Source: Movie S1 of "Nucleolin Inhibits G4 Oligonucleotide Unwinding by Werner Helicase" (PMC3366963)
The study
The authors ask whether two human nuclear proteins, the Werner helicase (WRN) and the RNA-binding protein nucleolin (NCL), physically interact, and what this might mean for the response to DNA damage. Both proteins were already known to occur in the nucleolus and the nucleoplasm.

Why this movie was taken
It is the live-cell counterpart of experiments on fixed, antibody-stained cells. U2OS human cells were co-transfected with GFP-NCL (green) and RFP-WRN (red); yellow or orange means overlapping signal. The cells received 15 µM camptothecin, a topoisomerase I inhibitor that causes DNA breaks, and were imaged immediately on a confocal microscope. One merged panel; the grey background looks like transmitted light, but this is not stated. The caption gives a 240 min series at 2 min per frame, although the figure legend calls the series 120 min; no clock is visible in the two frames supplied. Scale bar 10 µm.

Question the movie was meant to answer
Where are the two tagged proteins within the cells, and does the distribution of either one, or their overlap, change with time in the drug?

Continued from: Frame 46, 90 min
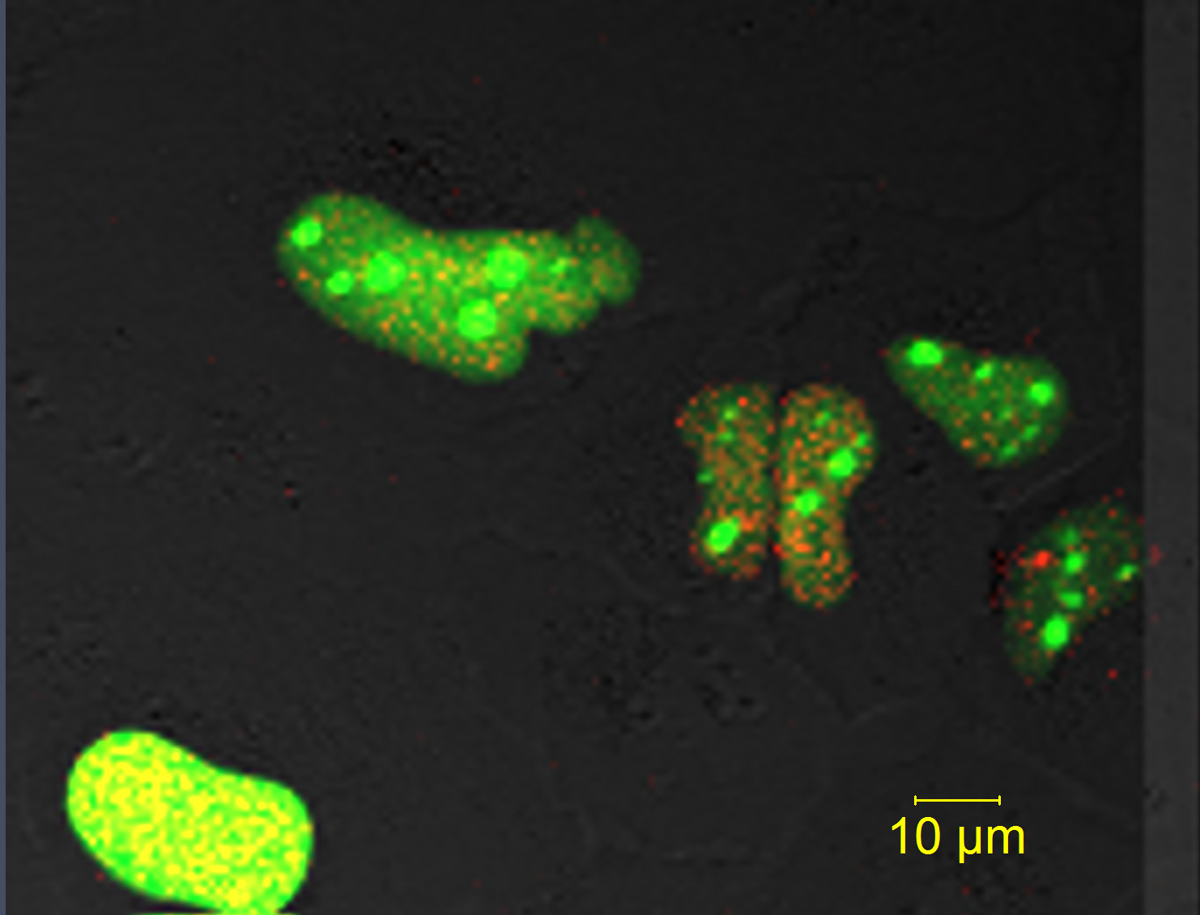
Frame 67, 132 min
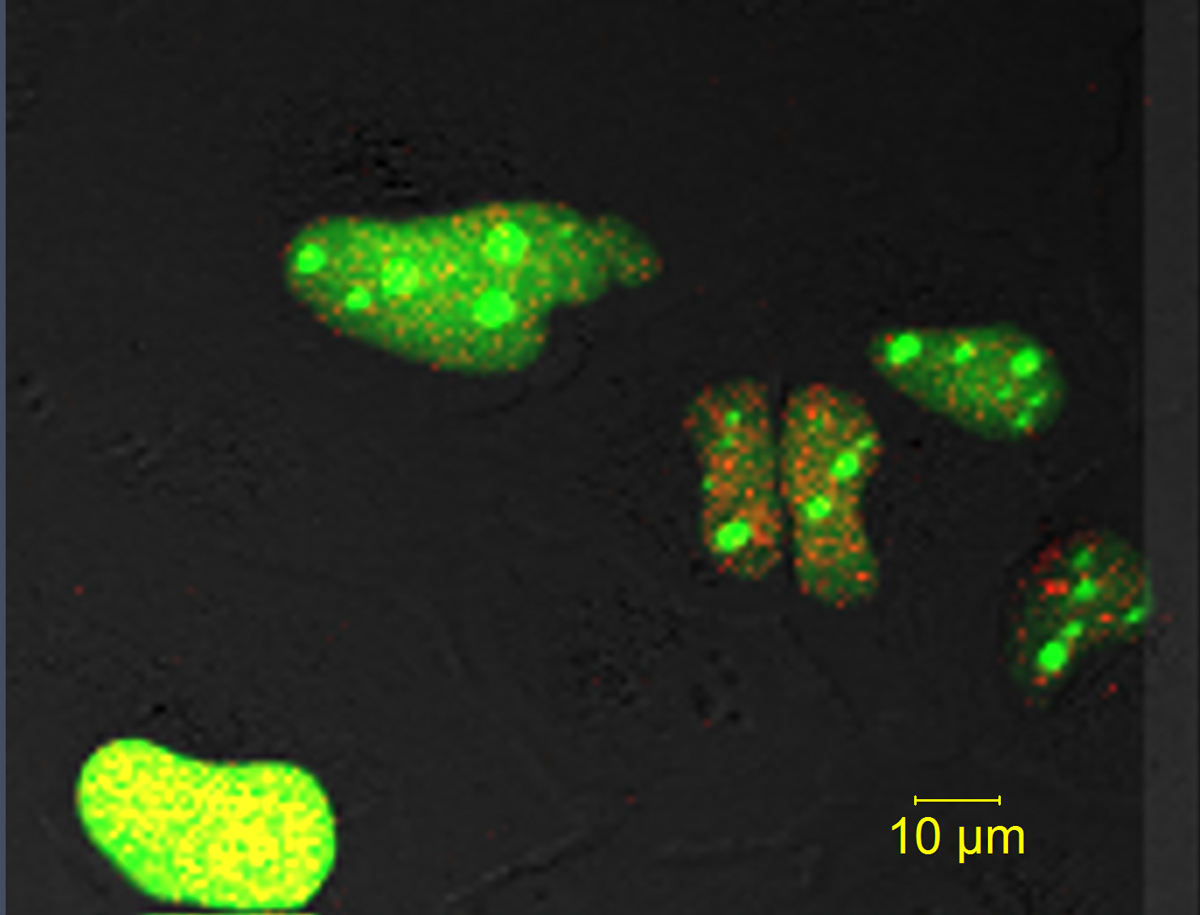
WRN and nucleolin hold the distribution seen at 90 min, so the drug-treated cells have probably settled rather than kept emptying their nucleoli. In the central group, RFP-WRN grains still fill the nucleoplasm and nucleolin bodies remain largely free of them. The elongated nucleus likewise shows no lasting return of WRN to its nucleoli.

Nucleolin still has two pools. Its nucleoplasmic GFP-NCL and the apparent size of its nucleoli swing together about every seven minutes in all cells with distinct nucleoli, which fits a focus cycle. Even so, at matching points of that swing, the nucleoplasm of the elongated nucleus and central group is still about 1.5 to 2 times brighter than in the first minutes, and little changed since 90 min. The gain is therefore lasting, but saturated nucleolar signal hides how much of it came from nucleoli. The upper neighbour alone keeps brightening as its outline widens, perhaps as more of it enters focus.

The lower neighbour keeps a compact WRN cluster beside its nucleolin bodies. A cluster was already at this nucleus's margin at 0 min and came to lie beside the nucleolin as the nucleus changed shape, around 60 min. It is therefore more likely a pre-existing aggregate of overexpressed protein than a repair focus made in response to the drug, though only a damage marker could settle it. The nuclei keep changing shape, probably as the cytoskeleton pulls on them, without altering this distribution.

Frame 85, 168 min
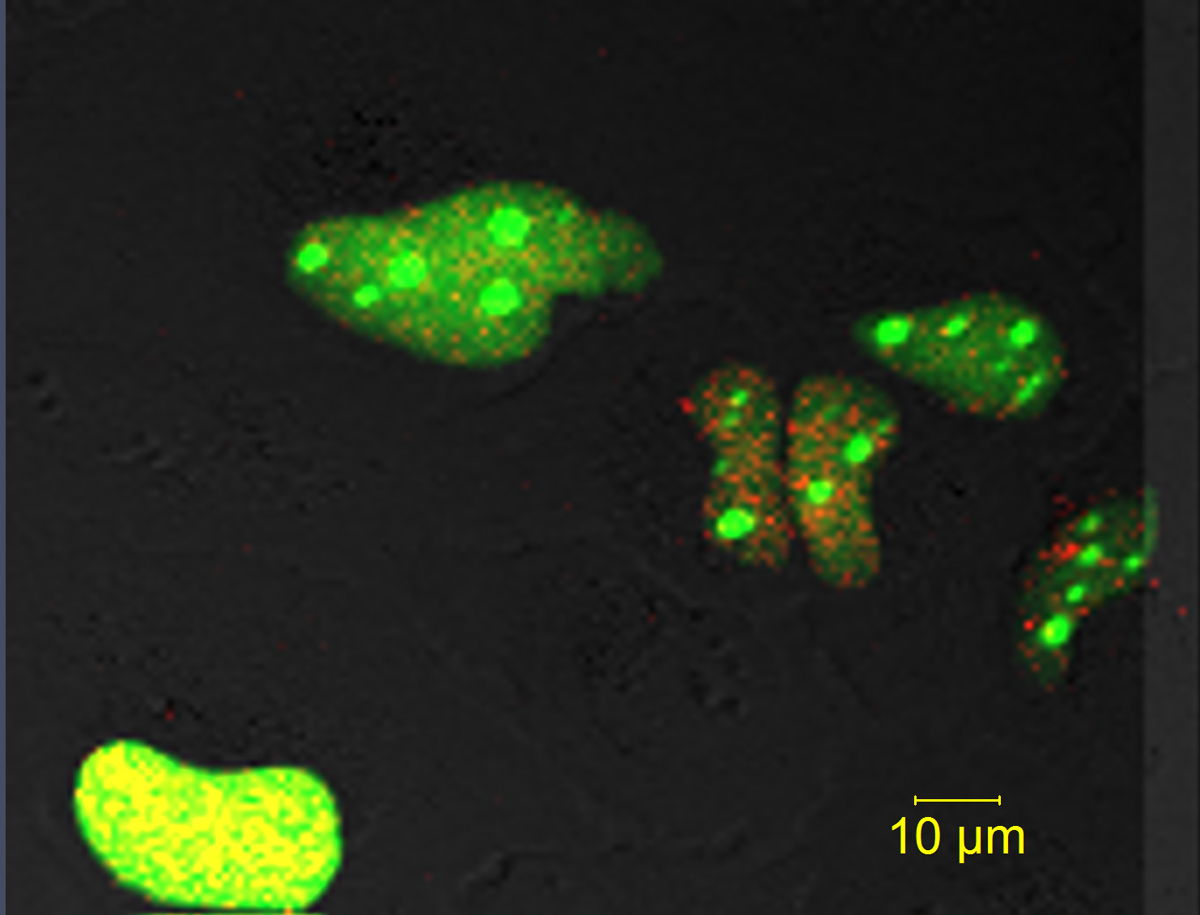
WRN and nucleolin remain in the places they had reached by 90 min, so prolonged camptothecin exposure brings neither further nucleolar emptying nor recovery. In the central group, RFP-WRN grains fill the nucleoplasm while the nucleolin bodies show at most slight overlap. The elongated nucleus's bodies are also mostly clear of WRN. WRN signal drops in most cells at 148 and 162 min, keeping the earlier rhythm of about 14 min, then returns to the same places, so nucleoplasmic WRN was not lost at these dips.

Nucleoplasmic GFP-NCL and nucleolar size still rise and fall together, as expected from focus, around a level that has barely moved since 132 min, so further nucleolin release cannot be claimed. The retained nucleoli suggest that part of the nucleolin stays anchored despite probable transcription stress.

The lower neighbour's WRN cluster keeps its place beside a nucleolin body as its nucleus bends into a crescent. This suggests a stable attachment, but a cluster that predates most of the drug exposure is still more likely an aggregate than a repair focus. The central group shows two intact nuclei, possibly sisters, making my initial suggestion of abnormal nuclei less likely.

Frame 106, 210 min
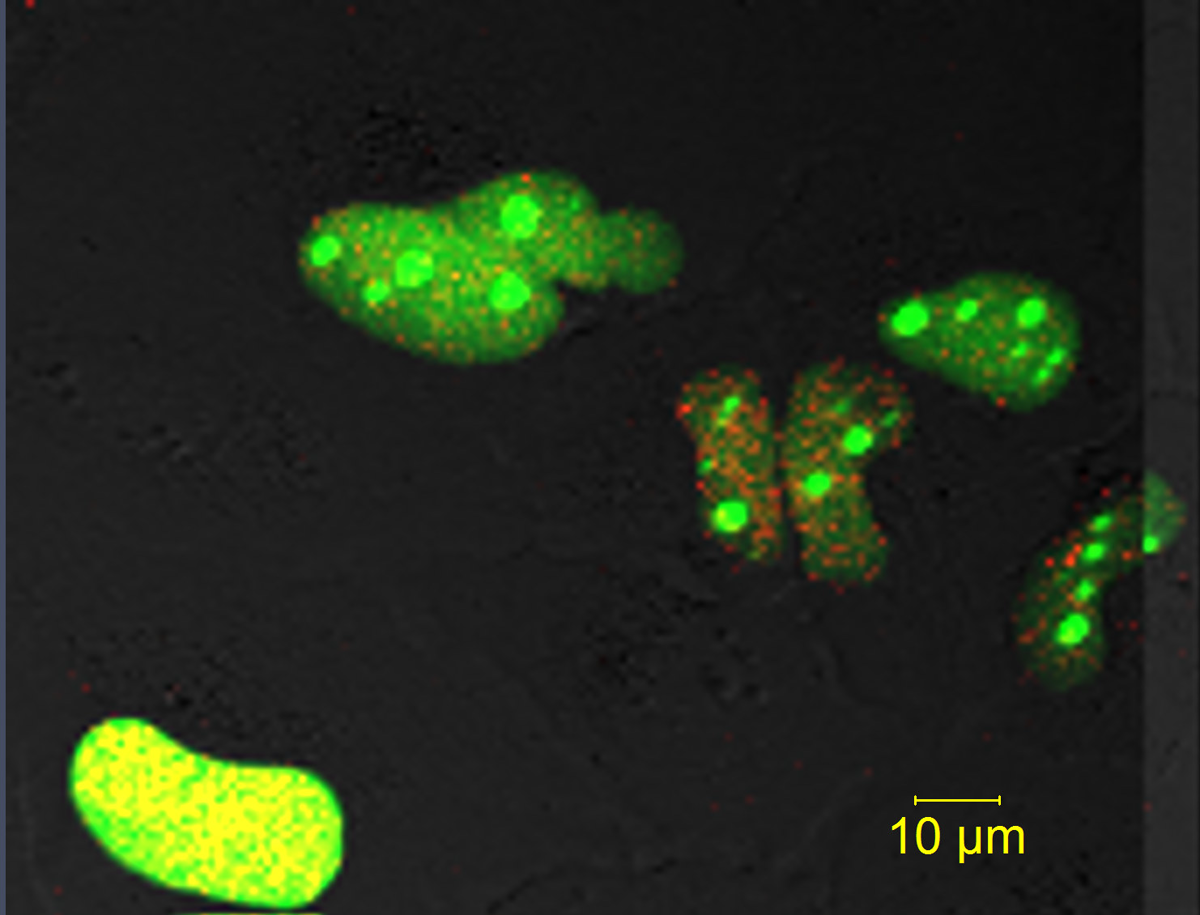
WRN and nucleolin keep the same distribution for another 42 minutes, so the drug-treated cells still show neither recovery nor further nucleolar emptying. In the central pair, RFP-WRN grains fill the nucleoplasm and largely spare the nucleolin bodies. WRN signal falls sharply in all cells at 204 min, then returns to the same compartments, as after earlier dips. Nucleoplasmic GFP-NCL and nucleolar size rise together around 206–208 min and fall back by 210, again as focus would produce. Apart from these swings, the right-hand nucleus of the pair has lost roughly a tenth of its signal from both proteins. WRN can be degraded in camptothecin (PMC4924640), but a joint loss fits a shift in focus better.

The nuclei change more than the proteins do. A lobe of the elongated nucleus, containing no large nucleoli, is now set off by a deeper constriction, and the right-hand nucleus of the central pair bends further. Nucleoli keep their relative order, probably because rDNA and surrounding chromatin hold them.

The lower neighbour's WRN cluster has loosened into several grains beside the same nucleolin bodies, so the single stable attachment I suggested at 168 min is less convincing.

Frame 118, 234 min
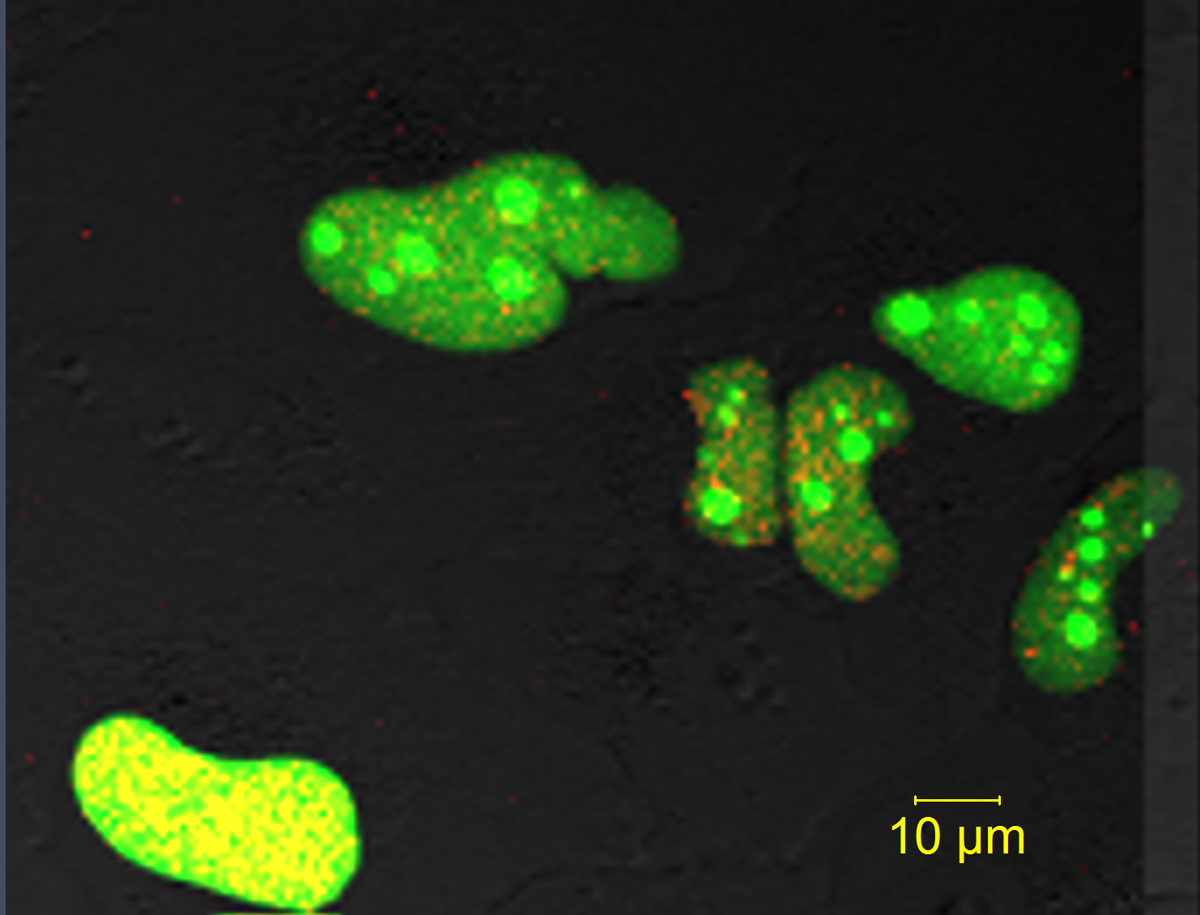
WRN and nucleolin end the period as they have been since about 90 min, so camptothecin-treated cells show a sustained redistribution without visible recovery. RFP-WRN drops in most cells at 218 and 226 min but each time returns within two minutes to the nucleoplasm, still largely sparing the nucleolin bodies of the central pair. The few overlapping specks on the larger nucleoli come and go, so they do not show WRN re-entering.

The central pair's nucleoplasm now shows more overlap, but this is not evidence of new association: nucleoplasmic GFP-NCL and nucleolar size fell together at 232 min and rose together by 234, as focus would produce. WRN's loss of nucleolar enrichment remains the firmest result. The elongated nucleus and central pair also keep about twice the nucleoplasmic GFP-NCL they began with, even allowing for the swings, but saturated nucleoli leave open whether it was released from them or newly made.

The elongated nucleus keeps its constricted lobe attached, and no nucleus fragments, so these cells show no obvious nuclear breakdown. The lower neighbour retains only a few WRN grains beside its nucleoli, further weakening the idea of one stable repair focus.

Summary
Nucleoli assemble ribosomes on rDNA; nucleolin binds pre-ribosomal RNA there, and WRN helps repair DNA and restart forks. Camptothecin traps topoisomerase I on DNA, breaking forks and stalling RNA polymerases. At 0 min nucleolin was nucleolar and WRN was enriched in the larger nucleoli, about six-fold over nucleoplasm in the elongated nucleus and about 2.5-fold in the central pair. WRN then left gradually: half the excess was gone in roughly 13–16 min in all three nuclei, and by 48–60 min it was mostly lost, while each nucleus kept about the same total WRN signal. In other U2OS cells YFP-WRN relocated about 60 min after camptothecin (PMC4924640). The distribution persisted to 234 min, without recovery. Nucleoli kept a bright share of GFP-NCL throughout. Nucleoplasmic nucleolin about doubled in the elongated nucleus and central pair by 48 min and stayed up, beyond a focus swing of about 7 min; saturated nucleoli hide whether it came from them. Probably less pre-ribosomal RNA weakened nucleolar retention while damaged DNA drew WRN; neither was measured. Times assume 2 min per frame.

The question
Partly answered. At 0 min both proteins overlap in the larger nucleoli of the elongated nucleus and central group, with weaker nucleoplasmic pools. At 48 min WRN is mainly nucleoplasmic in both, and at 90, 168 and 234 min it still lacks nucleolar enrichment. The large nucleus also loses its WRN-rich patches, more slowly. Nucleolin changes less: nucleoli retain it while nucleoplasmic signal rises. Overlap therefore decreases in nucleoli and becomes scattered through nucleoplasm. The 6 min frame shows reversible WRN dimming, not relocation; such dips recur about every 14 min in all cells, so they are probably imaging. Few cells, variable expression, saturation, focus changes and no untreated control limit the answer. Shared location cannot show binding or joint movement.

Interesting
1. WRN leaves nucleoli more completely than nucleolin, which suggests weaker or different anchorage. I am fairly confident of the difference, but not of its cause. FRAP of both proteins, comparing camptothecin with a selective RNA polymerase I inhibitor, would test whether rRNA synthesis holds each one.

2. The elongated nucleus and both central nuclei lose nucleolar WRN on nearly the same time course. Replication forks break only in S phase, so unless these cells share it, a signal common to all phases, such as stalled transcription, may release WRN. Confidence is low with so few cells, two possibly sisters. Add a live PCNA marker for S phase, and compare cells with replication blocked before the drug.

3. Nuclei bend, indent and constrict while nucleoli mostly keep their order; the lower neighbour becomes a crescent and the elongated nucleus forms a lobe. Cytoskeletal force or a softened lamina could do this, while chromatin tethers the nucleoli. The shape change is clear, but its link to the drug is unknown. Compare untreated cells, image lamin and actin in z-stacks, and inhibit myosin II or microtubules.

